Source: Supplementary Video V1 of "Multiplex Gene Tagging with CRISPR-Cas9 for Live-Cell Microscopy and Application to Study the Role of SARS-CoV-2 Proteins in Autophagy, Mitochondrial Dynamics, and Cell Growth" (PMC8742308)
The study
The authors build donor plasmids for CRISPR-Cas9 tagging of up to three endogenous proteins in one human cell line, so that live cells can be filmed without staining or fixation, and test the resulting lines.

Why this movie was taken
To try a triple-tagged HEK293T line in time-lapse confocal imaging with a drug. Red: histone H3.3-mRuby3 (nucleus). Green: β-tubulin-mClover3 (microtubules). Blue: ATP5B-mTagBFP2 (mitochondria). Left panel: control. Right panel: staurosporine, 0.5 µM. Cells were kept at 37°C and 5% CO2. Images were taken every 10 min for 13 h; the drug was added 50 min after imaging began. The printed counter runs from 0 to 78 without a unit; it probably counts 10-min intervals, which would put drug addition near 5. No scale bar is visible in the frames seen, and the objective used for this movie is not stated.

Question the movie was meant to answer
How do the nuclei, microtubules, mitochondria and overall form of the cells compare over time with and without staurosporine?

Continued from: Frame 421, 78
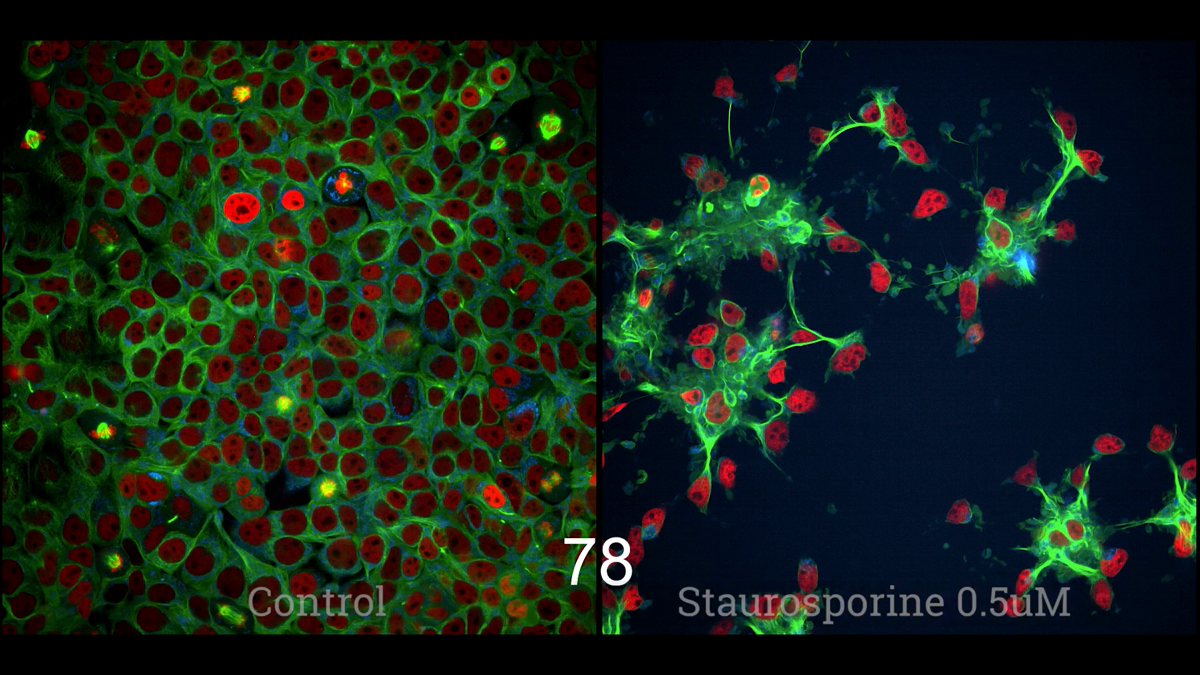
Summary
HEK293T cells keep their form through microtubules, actomyosin and adhesion, and rebuild their microtubules into a spindle to divide. Taking each count as 10 min, control cells cycled throughout: several formed spindles within about 10 min of chromatin condensing, waited from under an hour to several hours, then segregated chromosomes and reached midbody-like bars within 10–30 min. They also spread back into gaps. One binucleate control cell divided into about four (46–57), and another built a single large spindle near the end.

Before staurosporine (near clock 5), the sparse islands had broad lamellae and some dividing cells. Their borders frayed at 6 and became spiky at 7. By 9 the mitotic figures had disappeared without a normal division, and no convincing spindle formed later, as expected if CDK1 is inhibited. Gaps merged by 14, cells detached from about 28, and tubulin cables partly frayed from 33. The covered area fell about 12% by 9 and 30% by the end. Loss of actomyosin tension and adhesion, neither labelled here, probably drove the collapse. Most nuclei still visible were whole about 12 h into the drug, but countable nuclei fell from about 90 to 50, mainly between 19 and 43, and one cell condensed its H3.3 into blocks and shed blebs (47–62), probably apoptosis.

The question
The movie answers it partly. Form and microtubules differ clearly: control cells keep a continuous sheet with interphase arrays and spindles, whereas treated cells go from spread islands (clock 0) to spiky borders (9), tubulin-rich arms (33) and scattered clusters (55, 78). Nuclei differ mainly in cycling: control chromatin keeps condensing and segregating, while most visible treated nuclei remain in interphase form. Survival is not answered, because the missing nuclei may have stacked out of focus, floated off or died. Mitochondria are poorly answered: the brightest treated ATP5B patch was there before the drug and only enlarged near 30, and the dim signal cannot show fusion, fission or function. The treated panel's raised ATP5B-channel background also prevents comparing brightness between panels. Different starting densities, one field per condition and focus changes limit quantitative comparison.

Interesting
First, many treated nuclei end up at the outer tips of arms, while the tubulin-rich centres show few nuclei in the plane (33–78). Cell bodies may move outward while old contacts hold their extensions, or central nuclei may be stacked out of focus or lost. The arrangement is clear, the cause uncertain. Z-stacks, membrane and cadherin labels in mosaic islands, and ROCK or myosin inhibitors would test it.

Second, mitotic cells apparently left mitosis without a normal division soon after the drug (7–9): one cell's two joined chromatin bands closed into a single nucleus. This suggests forced mitotic exit, with moderate-to-low confidence because few cells were seen and another ended with two chromatin bodies. Faster z-stacks with a cyclin B reporter, a selective CDK1 inhibitor and later DNA-content measurement would separate it from missed anaphase.

Third, some control cells stay in mitosis nearly 13 h. Two star-shaped spindles ringed by chromatin last from clock 0 to the end, and a rounded, mitochondria-rich cell keeps tubulin inside clumped chromatin. Another parts its chromatin into two joined masses at 19–21, then gathers it around one array by 26–28. Persistent checkpoint signalling with monopolar spindles, and chromatids parting during arrest, could explain these. Confidence is high for the long arrests and low for their cause. Centrosome, cyclin B and caspase reporters, plus MPS1 inhibition, would distinguish these.

Fourth, the binucleate control cell's cross-shaped midbody (56–57) shows that tetraploid cells in this line can divide into more than two. Centrosome labels would show whether extra poles cause it.

